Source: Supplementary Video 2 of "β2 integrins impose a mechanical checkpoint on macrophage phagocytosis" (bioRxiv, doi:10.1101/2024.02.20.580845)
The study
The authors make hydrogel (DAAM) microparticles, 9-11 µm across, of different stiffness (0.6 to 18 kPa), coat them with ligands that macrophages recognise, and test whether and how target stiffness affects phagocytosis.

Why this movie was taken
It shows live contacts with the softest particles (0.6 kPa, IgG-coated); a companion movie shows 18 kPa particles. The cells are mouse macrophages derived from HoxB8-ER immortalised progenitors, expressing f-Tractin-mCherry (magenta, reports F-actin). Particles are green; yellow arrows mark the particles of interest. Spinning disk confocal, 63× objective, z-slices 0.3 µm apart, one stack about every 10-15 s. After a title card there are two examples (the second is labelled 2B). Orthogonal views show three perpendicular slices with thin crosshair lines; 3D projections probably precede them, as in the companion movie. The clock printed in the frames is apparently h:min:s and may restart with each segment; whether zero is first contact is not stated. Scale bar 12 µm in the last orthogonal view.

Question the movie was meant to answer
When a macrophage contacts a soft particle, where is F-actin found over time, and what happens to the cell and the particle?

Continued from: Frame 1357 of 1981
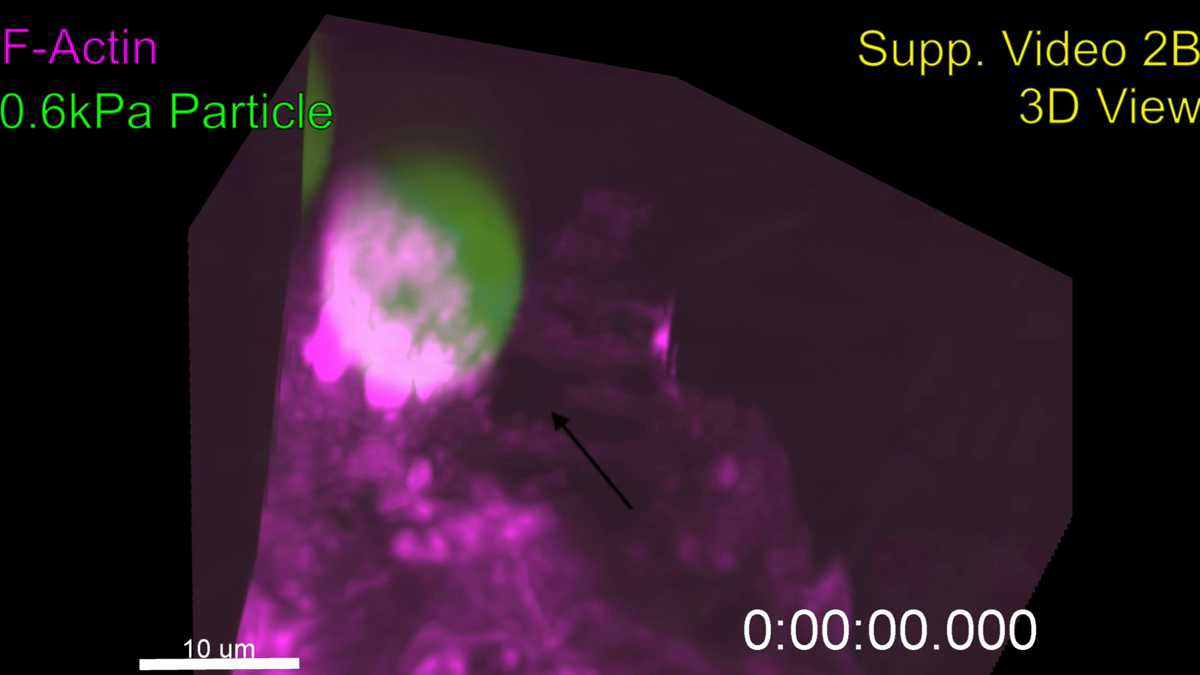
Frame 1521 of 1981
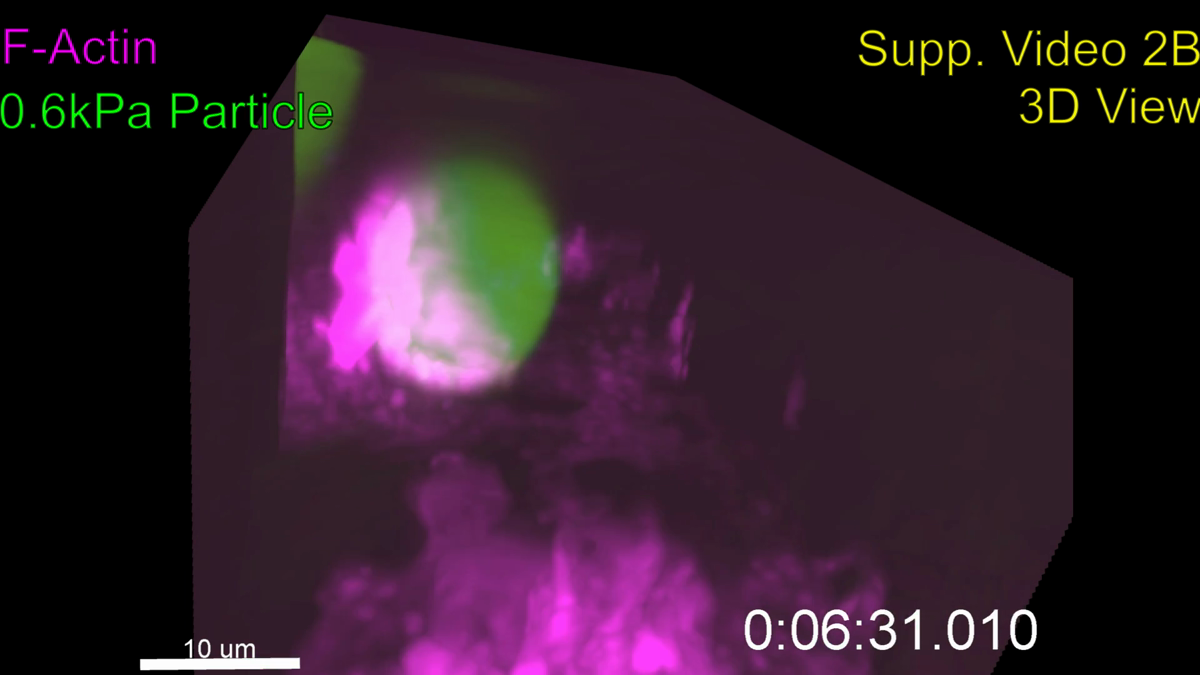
The macrophage keeps F-actin on the soft particle for six and a half minutes but loses coverage rather than gaining it. The small gap fills within a minute and dense actin peaks at about 1-1.5 minutes; broader openings and a lacy mesh then appear, dense actin falls to roughly half by 5.5 minutes, and it partly recovers by 6.5. Meanwhile the bare strip beside the sheet widens from about 4 to 6.5 µm, so the margin recedes, although a turning particle could add to this. Actin is therefore turning over without advancing the cup.

F-actin also accumulates outside the contact, on the flank opposite the bare face. Small lobes there become one large mass by about 4.5 minutes, then spread along the particle, while the lobes facing the cell body disappear. The particle meanwhile shifts about 2 µm away from this mass, mostly after 2.5 minutes. Protrusive actin may be pushing it, although cell movement could also carry it.

The cell body's thin actin sheet opens dark gaps while folds rise and fall; a narrow bridge pushes toward the particle at about 4.5-5.5 minutes, then tall folds gather farther away. Another particle enters farther into view without visible actin recruitment.

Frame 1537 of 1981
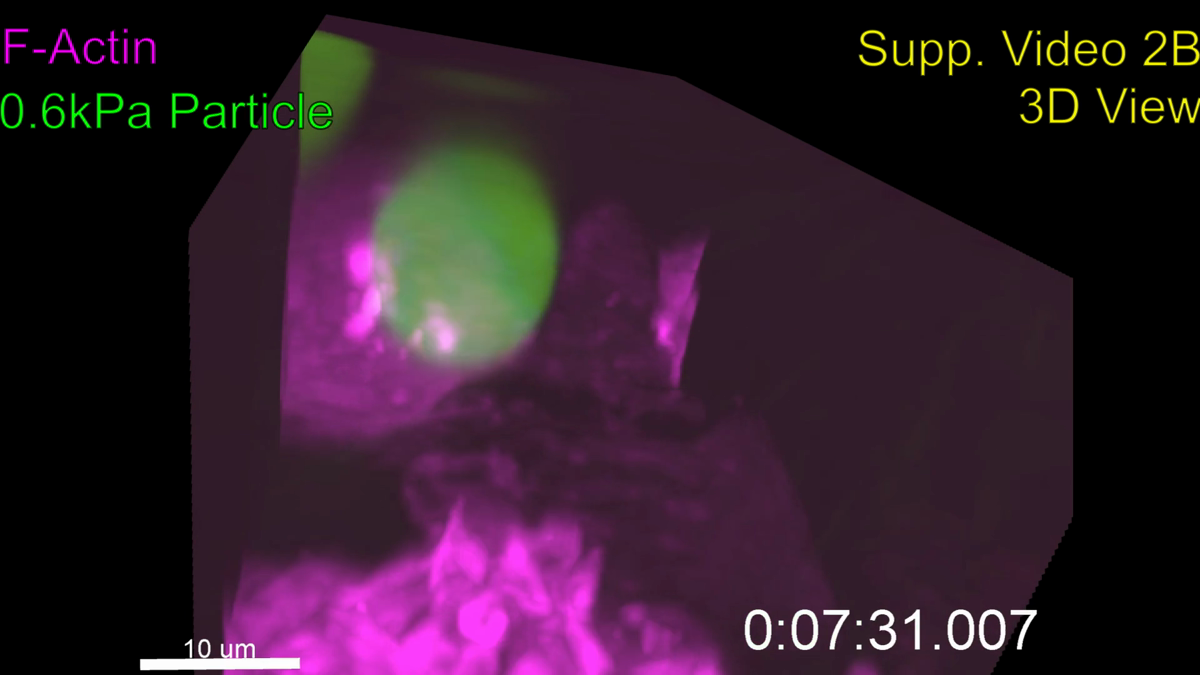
The macrophage abruptly dismantles most of its F-actin cup. The dense sheet persists through 7:01 and opens in the middle by 7:16. Within the next 15 seconds it collapses to a few clumps, on the outer flank and near the cell-facing base. F-actin stays bright in the cell body, so bleaching or focus loss cannot easily explain this. Disassembly clearly outpaces assembly here, though whether it lasts is unknown.

A faint haze still ends at the old cup margin, so thin cortex and membrane probably remain on the particle. The far face stays bare and the particle moves less than 1 µm, which argues against both closure and full release.

Puncta in the sheet beside the particle fade steadily from about 6:30 and leave it smooth by 7:31, so the trigger may be broader than the cup and begin before it falls apart, perhaps a calcium pulse activating actin-severing proteins. Meanwhile, the cell body raises a large, dome-like ruffle by 7:01, then spiky folds, and a thin fold enlarges across from the particle. The cell body brightens from 6:46, before the cup is lost, so freed actin monomers cannot have started these protrusions, although they may feed them.

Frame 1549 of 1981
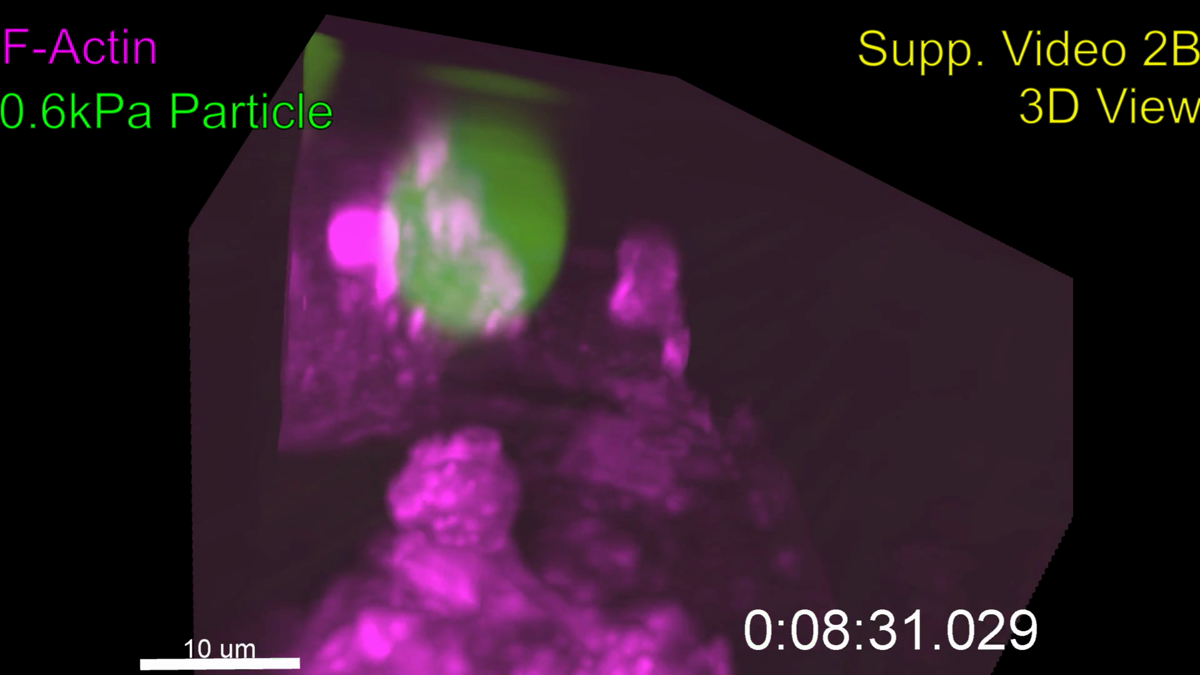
The macrophage rebuilds its F-actin cup within a minute, so the collapse was a transient disassembly, not abandonment of the target. Actin on the particle stays sparse through 7:46, faint streaks return by 8:01, and by 8:31 clumps form a band along the cup margin with a dimmer area behind it. Receptors probably stayed engaged and restarted Arp2/3-driven assembly, favouring the rim. This is the clearest rim-like pattern in this cell, but the margin has not advanced and the opposite face stays bare.

The outer-flank clump rounds up and grows to about 4 µm, while the particle shifts roughly 2 µm away from the cell body in this oblique projection, which may include rising off the substrate. Actin pushing could contribute, but so could cell movement.

Puncta also begin to return in the sheet beside the particle, supporting a transient, broader trigger such as a calcium pulse. In the cell body, spiky folds give way to a knobbly, rounded protrusion about 8 µm across, perhaps a large ruffle or a bleb regaining its actin cortex.

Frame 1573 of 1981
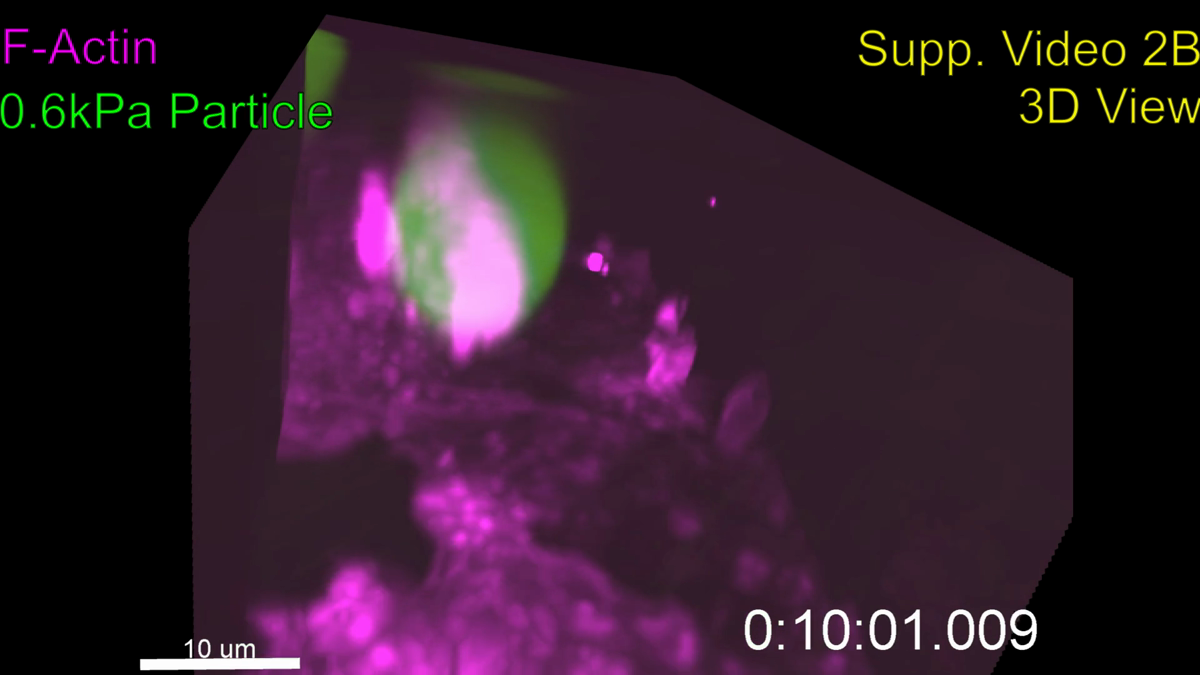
The macrophage rebuilds its cup as a dense F-actin band at the margin instead of the sheet it had before. Separate clumps enlarge from 8:46 and fuse into a nearly continuous band by about 9:31, broadest and brightest near the cell body, while the area behind stays dimmer and mottled. Receptor signalling is therefore probably driving net assembly near the rim, where fresh ligand would be met. The bare strip beyond the band narrows from about 5 to 3 µm by 10:01, although the particle hardly shifts, so the margin probably moves forward modestly; a turning particle could give the same appearance, and the opposite face still stays bare. The rebuilding brings no obvious pull.

The outer-flank clump splits into lobes, then flattens along the particle to about 7 µm long, perhaps joining the cup wall.

The knobbly protrusion collapses by 9:16 into folds and streaks, leaving a punctate, narrowed bridge toward the particle by 10:01. Its folding favours a ruffle over a simple bleb. The fold across from the particle also shrinks, so actin may be shifting back to the cup.

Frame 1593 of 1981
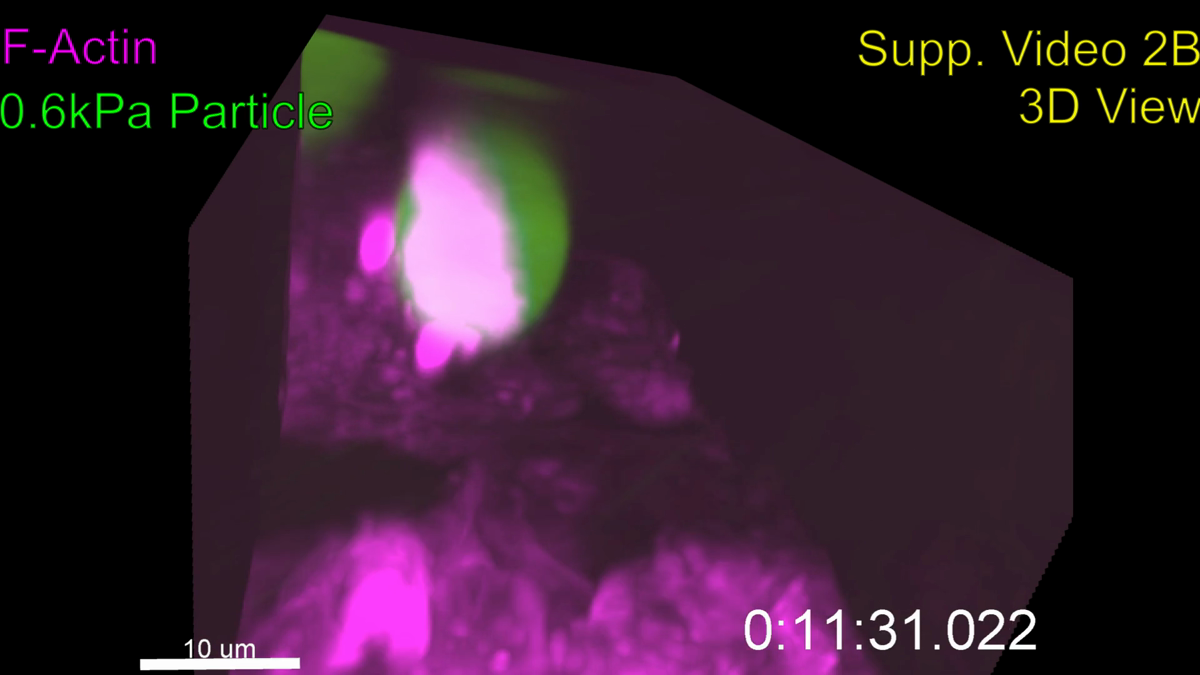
The macrophage refills its cup backward from the margin, so the rim-like band was a stage of recovery rather than a rim moving on with actin clearing behind it. Curved streaks appear in the dimmer area by 10:16, the band widens by 10:46, and by 11:16 dense F-actin covers most of the near face. The margin gains no clear ground, and the opposite face stays bare. Assembly probably resumed throughout the engaged membrane, without the local disassembly that would restrict it to a rim.

The outer-flank clump shortens to about 4 µm and stays separate, so it did not join the cup wall as I suggested, while a lobe enlarges at the cell-facing base.

The cell body raises broad, curling ruffles by 10:46, then tall folds and a bright mass by 11:31. Because these grow as the cup refills, my idea that cup and ruffles exchange a limited actin pool looks weaker. The fold across from the particle fades into a diffuse sheet.

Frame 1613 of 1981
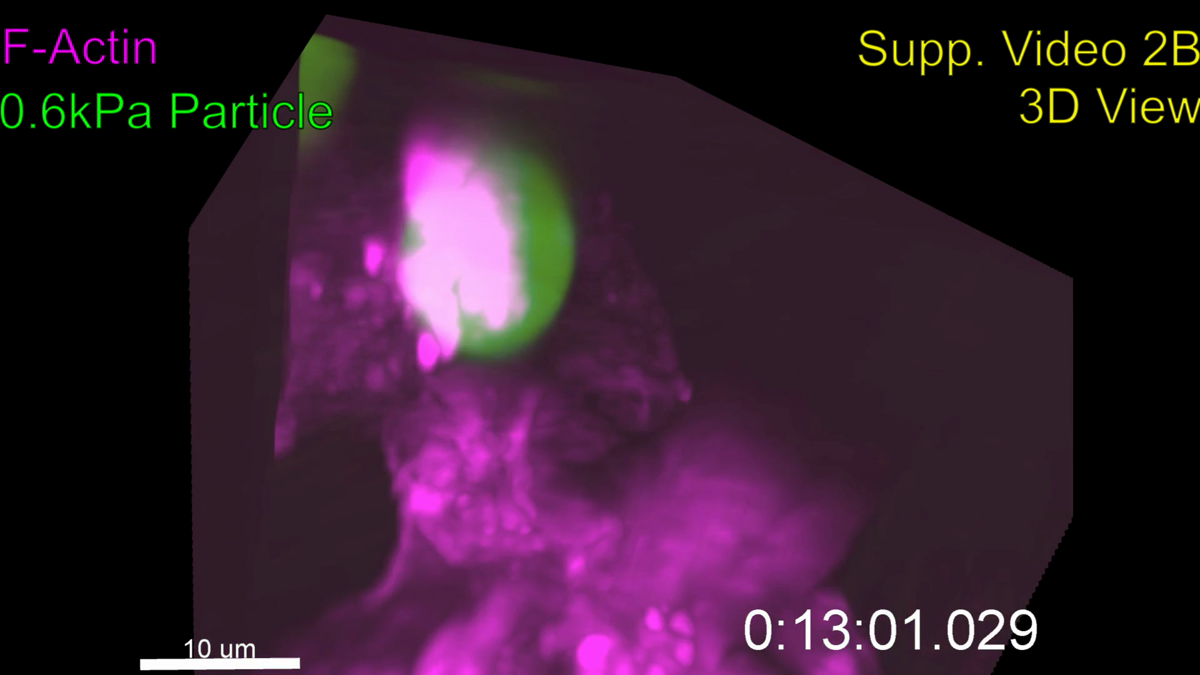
The macrophage loses dense F-actin from the cell-facing end of its cup while the rest of the contact stays densely covered. The edge there begins to recede by about 12:16, and by 13:01 an uneven notch exposes the particle. Local disassembly probably outpaces assembly here, although a tilting cup could contribute. This is far smaller than the earlier collapse and brings no progress, since the margin along the bare face gains no clear ground. The outer-flank clump shrinks to roughly 2 µm, while actin bulges beyond the particle at the end farthest from the cell body.

The cell body sends a broad, domed ruffle toward the particle by 12:01. It falls back into streaks, then a ring-like fold forms at 12:31, perhaps a macropinocytic cup, and becomes a knot of folds about 10 µm across near the cup's base by 13:01. A dark gap opens beside this bridge, suggesting local retraction. The particle shifts about 1 µm toward the cell body, too little to show an active pull.

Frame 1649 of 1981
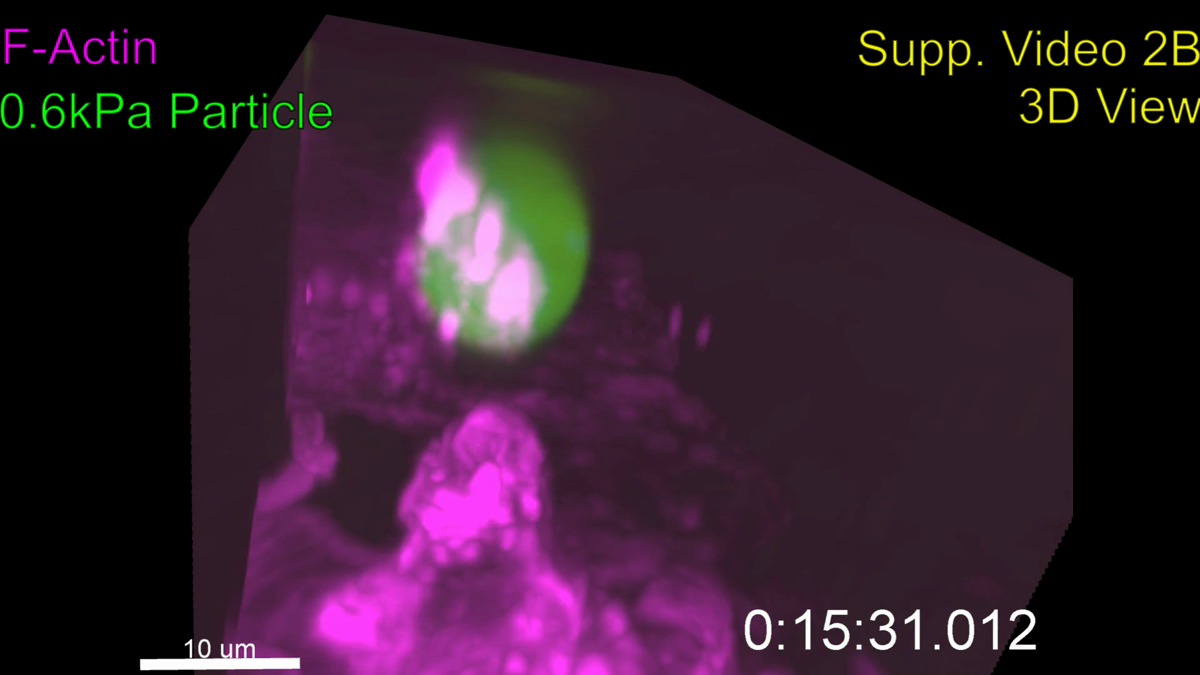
The macrophage thins its cup again, this time piecemeal. F-actin fades at the cell-facing end by 13:46, a clump returns there by 14:16, and openings then widen until only separate clumps remain at 15:31, so the small notch in my last note probably began a wider loss. Disassembly outpaces assembly more gradually than in the earlier collapse. Puncta persist in the sheet beside the particle, which favours a cause local to the cup.

The remaining clumps form a slanting band. Its margin holds near the cell body but recedes at the far end, where a tapered actin lobe persists; particle rotation could contribute. The bare face gains no covering, and the outer-flank clump fades.

The cell body raises a broad ruffle, then a tongue-like fold that reaches the particle's base in projection by 14:16-14:31. It falls back without climbing the particle, leaving a compact, actin-rich knob by 15:31. Protrusive capacity therefore remains, but it isn't converted into engulfment.

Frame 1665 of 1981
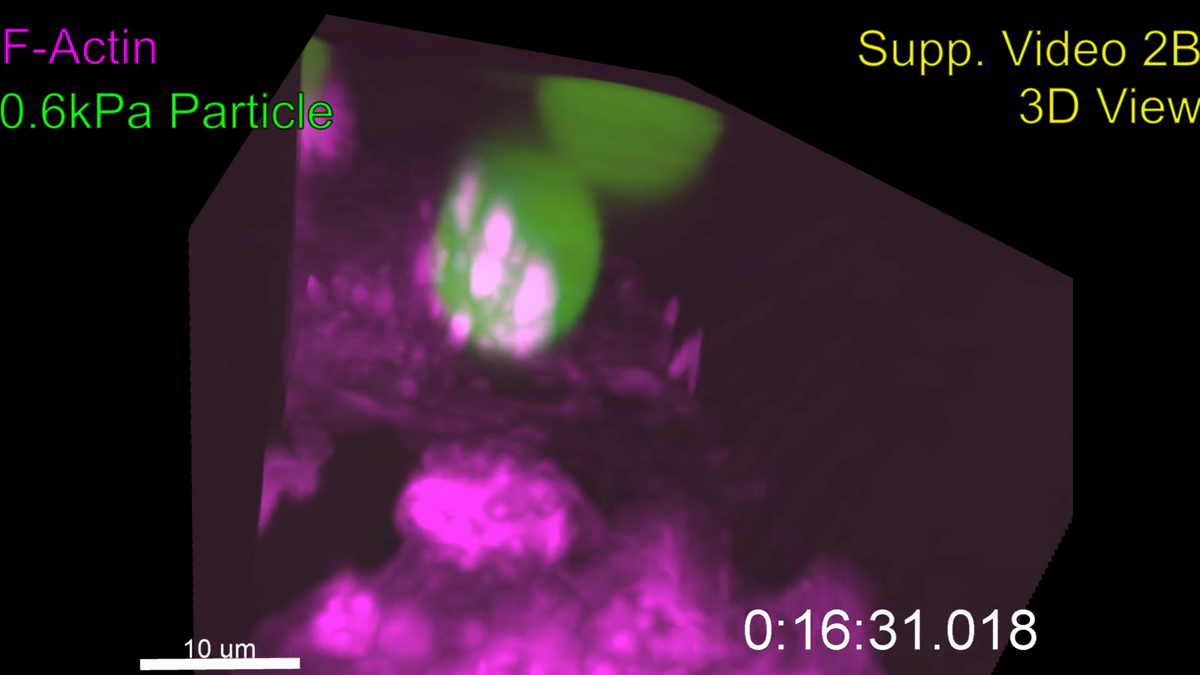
The macrophage keeps a sparse, partly dismantled cup instead of rebuilding it as it did after the first collapse. The main F-actin clumps hold nearly the same places on the particle for a minute, while the lobe at the end farthest from the cell body shrinks steadily to a faint streak. Loss at that end thus continues. A little actin returns at the cell-facing base, but the bare face gains no cover. Probably only patches of engaged membrane now sustain net Arp2/3-driven assembly, although the particle's roughly 1 µm shift away from the outer flank may include some rotation.

The actin-rich knob sends a short finger toward the particle at 15:46, loses it by 16:01, then sinks and broadens to about 12 µm. The gap to the particle widens, so this protrusion is withdrawing from the target.

Another particle comes close in projection without visible actin recruitment. F-actin appears beside a different particle at the volume's edge by 16:16-16:31, but its cell of origin is unclear.

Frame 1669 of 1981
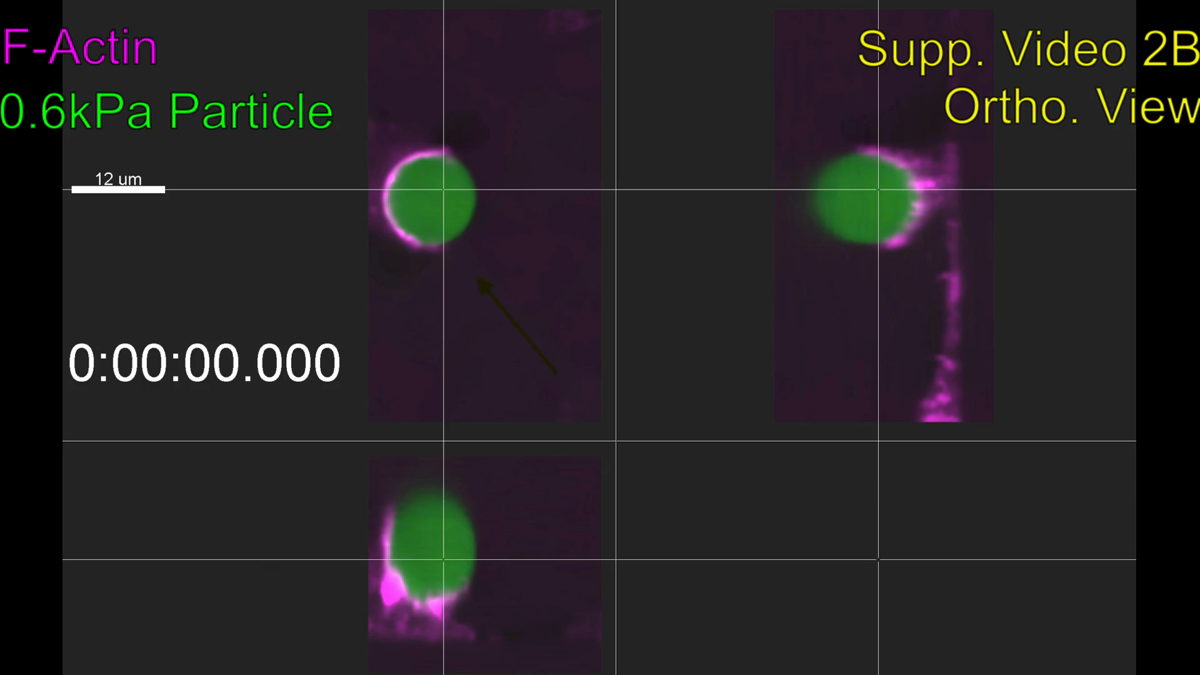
The clock has restarted, so this is probably the second contact in section rather than later behaviour. This macrophage has built a lopsided cup. On the engaged side a thin F-actin wall climbs about 12 µm up the axially blurred particle, past its widest part, while on the opposite side actin reaches only 2-3 µm above the base. The midlevel slice agrees, with a fairly smooth actin arc around about half the circumference. Receptor-driven assembly can therefore extend actin far up a soft target locally, but the rim has not spread around it.

The particle sits about 4 µm above the thin, substrate-attached part of the cell, joined to it by actin-rich stalks. Bright clumps at the base, up to about 3 µm across, show that the bulging lobes seen in projection include actin beneath the particle, and that F-actin has not cleared there. Its outline tapers beside the largest clump, perhaps a local indentation, though a single time point cannot prove it.

